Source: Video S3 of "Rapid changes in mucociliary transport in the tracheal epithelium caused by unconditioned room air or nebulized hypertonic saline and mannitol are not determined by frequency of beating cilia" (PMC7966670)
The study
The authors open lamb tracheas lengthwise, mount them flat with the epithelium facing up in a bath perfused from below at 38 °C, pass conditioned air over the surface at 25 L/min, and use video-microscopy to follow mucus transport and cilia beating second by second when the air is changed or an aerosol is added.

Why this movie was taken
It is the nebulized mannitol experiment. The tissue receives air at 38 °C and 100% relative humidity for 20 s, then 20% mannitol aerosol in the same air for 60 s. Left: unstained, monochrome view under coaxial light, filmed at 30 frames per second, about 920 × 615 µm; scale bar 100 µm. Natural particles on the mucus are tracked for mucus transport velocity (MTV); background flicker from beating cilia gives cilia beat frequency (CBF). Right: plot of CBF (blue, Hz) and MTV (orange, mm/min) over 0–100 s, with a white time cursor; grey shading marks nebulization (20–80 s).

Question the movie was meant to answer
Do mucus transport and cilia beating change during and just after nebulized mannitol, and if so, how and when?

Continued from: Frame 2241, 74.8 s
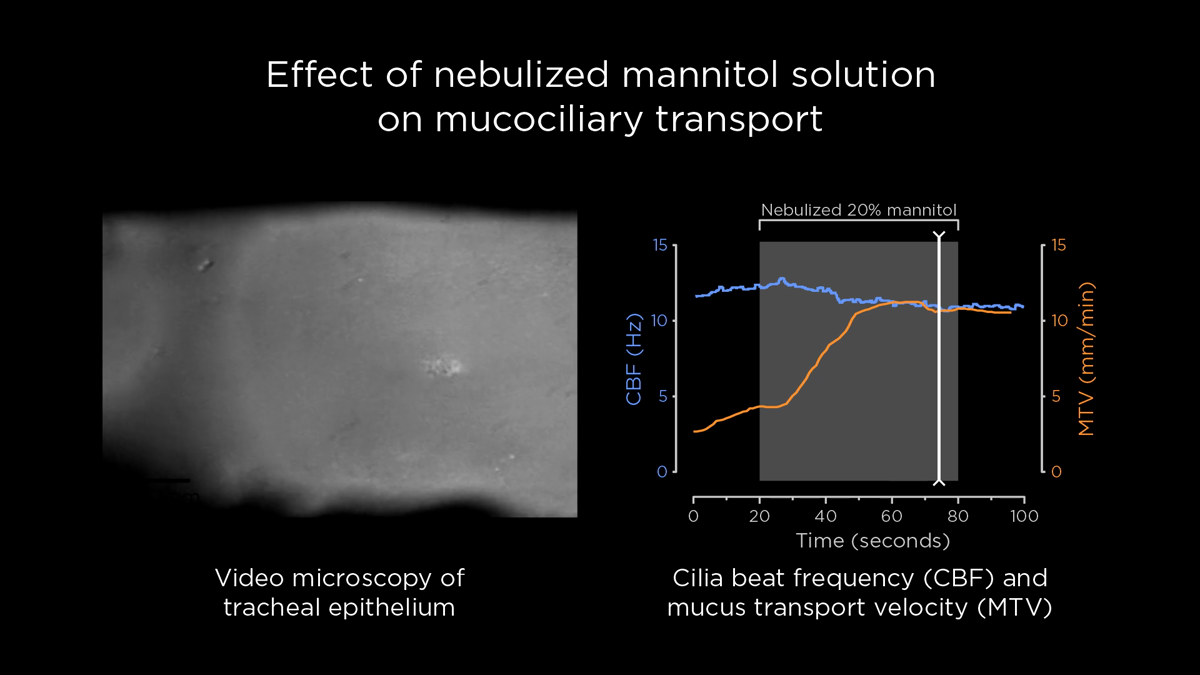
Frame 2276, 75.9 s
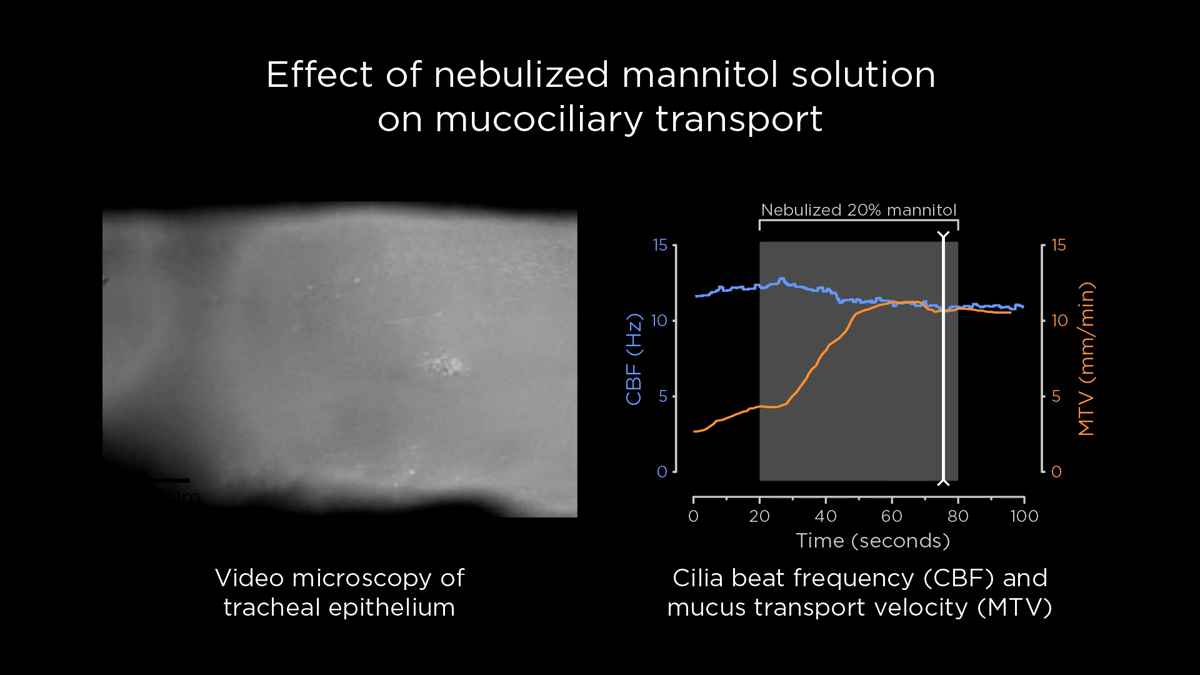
The mannitol-treated mucus is still travelling at its fast plateau, and its speed is steady across the tissue. The elongated particle near the formerly slow margin rides about 195 µm toward the shadowed end of the field in roughly 12 beats, or near 10.5 mm/min, without slowing as it passes over the darker area. A pair near the opposite margin moves the same way at a closely similar speed. These tracks agree with the plotted MTV of about 10.7, while CBF stays near 10.9 Hz.

Mean travel per beat is therefore still about 16 µm. The mist has now almost gone from the light path, after some 50 s over the tissue, yet neither rate changes, so the liquid and mannitol already on the surface probably keep the coupling as it is. Evenly matched tracks fit a connected mucus layer, but shared liquid flow remains possible.

The clump and the speck near the first margin hold position as material streams by, so their attachment withstands about 50 s of mannitol.

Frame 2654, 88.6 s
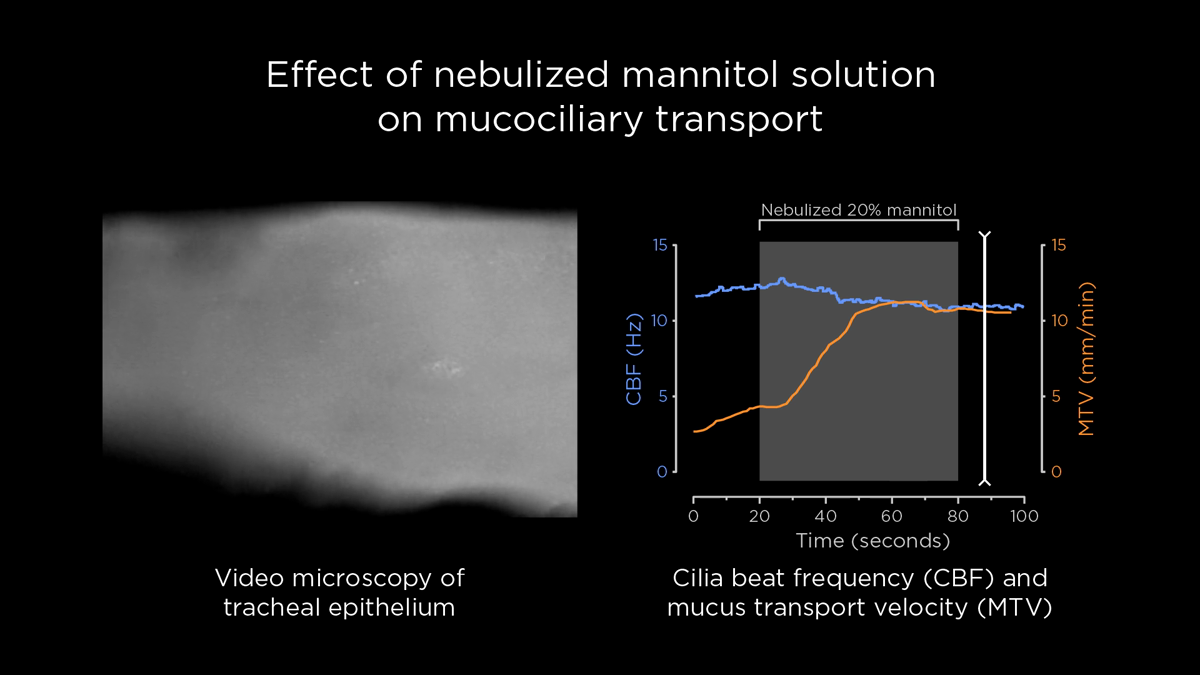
The mucus keeps its fast transport after the mannitol supply stops. MTV stays near 10.6-10.8 mm/min across the marked 80 s switch-off, and CBF holds near 10.9 Hz, leaving travel per beat near 16 µm. Because the mist had already cleared from the light path by about 76 s, the response has outlasted visible delivery by about 12 s. One elongated particle rides past at about 10.7 mm/min around the switch, and another crosses the whole field between 83 and 88 s at 10.8 mm/min, without slowing.

Mannitol and water already on the surface probably maintain the coupling, since this sugar alcohol is poorly absorbed. The cilia show no clear recovery, so whatever slowed them persists.

Few obvious particles pass by the end; the supply of debris may be thinning or simply patchy. The clump fades further but keeps its place. There is no mist now to hide it, so a deepening or clouding liquid layer over it is more plausible, and the dark shading that spreads along the margin opposite the formerly slow one fits a film whose surface is tilting there; defocus remains possible.

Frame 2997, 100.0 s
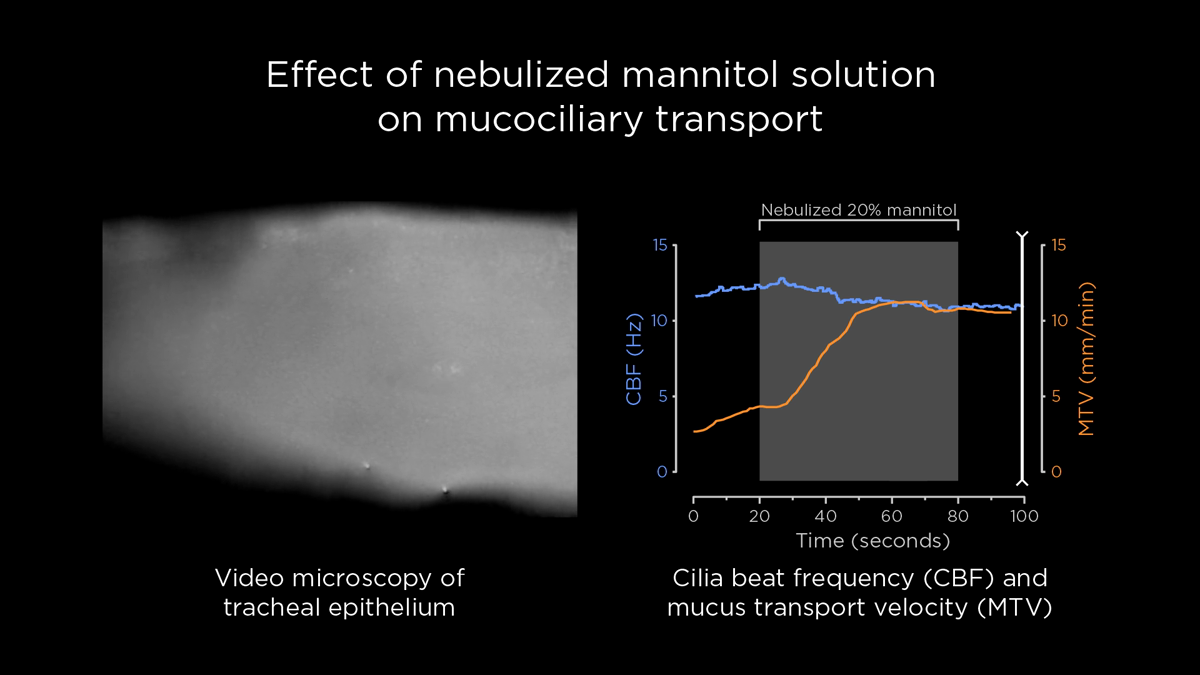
The main stream of wetted mucus keeps its fast transport, but mucus along one margin is now slower. MTV stays near 10.5 mm/min until its trace ends at about 96 s, and CBF near 10.9 Hz, or about 16 µm per beat. A fresh group of particles rides through near the formerly slow margin, and the largest crosses the field at about 10.7 mm/min, so debris arrives in patches. Along the opposite margin, where mucus went at 10-11 mm/min during the plateau, particles seen from about 90 s move at only 4-8, and two in the last seconds at about 7 and falling, and about 5. Dark shading has spread along that margin, so liquid may be pooling there too deep for cilia to drive well; a local return of drag is the alternative.

The clump is reduced to faint specks, but their pattern still partly matches the earlier one, which favours veiling by liquid over loss.

Overall, plotted mucus speed rose about 2.5-fold while beating slowed about 12%. In a similar sheep preparation, isotonic saline aerosol raised velocity only about 10-15% without changing CBF, whereas 7% saline doubled it and slowed the cilia (PMC10258716), so osmosis probably matters here beyond wetting. Recovery needs longer recording.

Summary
Ciliated tracheal cells push a mucus gel over a thin watery layer, so clearance depends on beat rate and on how well cilia engage and free the gel. From 0 to 20 s, in warm, saturated air, plotted transport rose from about 2.7 to 4.3 mm/min and CBF from 11.6 to about 12.2 Hz. Single particles show little of that rise; instead the mucus was sheared, with about 3 mm/min near one margin and 5-6 near the other. Nebulization was marked from 20 s, but mist dimmed the tissue only from about 25 s. Mucus began to accelerate at about 27-28 s, reached about 10.6 mm/min by 51 s and plateaued near 11.2 by 60-68 s, with both margins then nearly equal. CBF peaked near 12.8 Hz at about 26-27 s, then fell to about 11.3 by 45 s and 10.9 by 75 s. Mean mucus travel per beat rose from about 6 to 16-17 µm. Added water, drawn osmotically or deposited, probably reduced drag and improved coupling. The surface relief smoothed, and it did not return when the mist cleared at about 74-76 s. Transport stayed near 10.5 mm/min until its trace ended at about 96 s, although particles along one margin slowed to about 4-8 in the last 10 s.

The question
Yes: mucus transport changes strongly and cilia beating modestly, in opposite directions. Plotted transport rises about 2.5-fold from its pre-aerosol plateau, starting 7-8 s after the marked start but only 2-3 s after mist visibly arrives. CBF falls about 12% from its value at 25 s, mostly by 45 s. Both changes persist for about 20 s after the mist clears. The movie answers how and when clearly for this tissue: the plot gives the full time course, the 25.2 and 25.5 s frames show the mist arriving, 50.7 s the near-complete rise, and 74.8 and 100.0 s the plateau and persistence. Tracked particles independently support the acceleration and the fast pace. Cause is only partly answered: there is one specimen, a plotted baseline rise that may be tracer sampling, no isotonic aerosol control here, and no observed recovery. Other work in sheep trachea helps: isotonic saline aerosol raised velocity only 10-15% and left CBF unchanged, while 7% saline doubled velocity and slowed beating (PMC10258716). In this study's hypertonic saline recording, from another tissue, transport also rose as CBF fell, but it declined from about 10.3 to 8.9 mm/min by the end; in its room-air recording, beating and transport fell together.

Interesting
1. Mucus travels about 16 µm per beat at the plateau, probably more than one cilium's stroke reach. Authors working on sheep trachea suggest that shear-thinned mucus keeps sliding through both effective and recovery strokes (PMC10258716). The ratio is solid; the mechanism is a guess here. High-speed imaging of stroke and metachronal waves, with beating changed by temperature, would test it.

2. Mannitol evens out the flow. Streams that differed almost twofold at baseline run within about 10% of each other at the plateau, so the slow side gained about 3.5-fold and the fast side little more than twofold. Uneven adhesion or hydration, relieved by water, would explain this. I am confident of the speeds, unsure of the cause. Depth imaging of the mucus on both sides, before and after mannitol, would test it.

3. The clump holds its place while mucus streams past, loses its dark crescent by about 66 s, then fades to faint specks by 100.0 s. The crescent was probably a sloping mucus surface around a raised clump, not a gland pit, and the clump was probably covered, not lost. I am confident of anchoring, less so of identity. Mucin staining, histology and depth imaging would settle it.

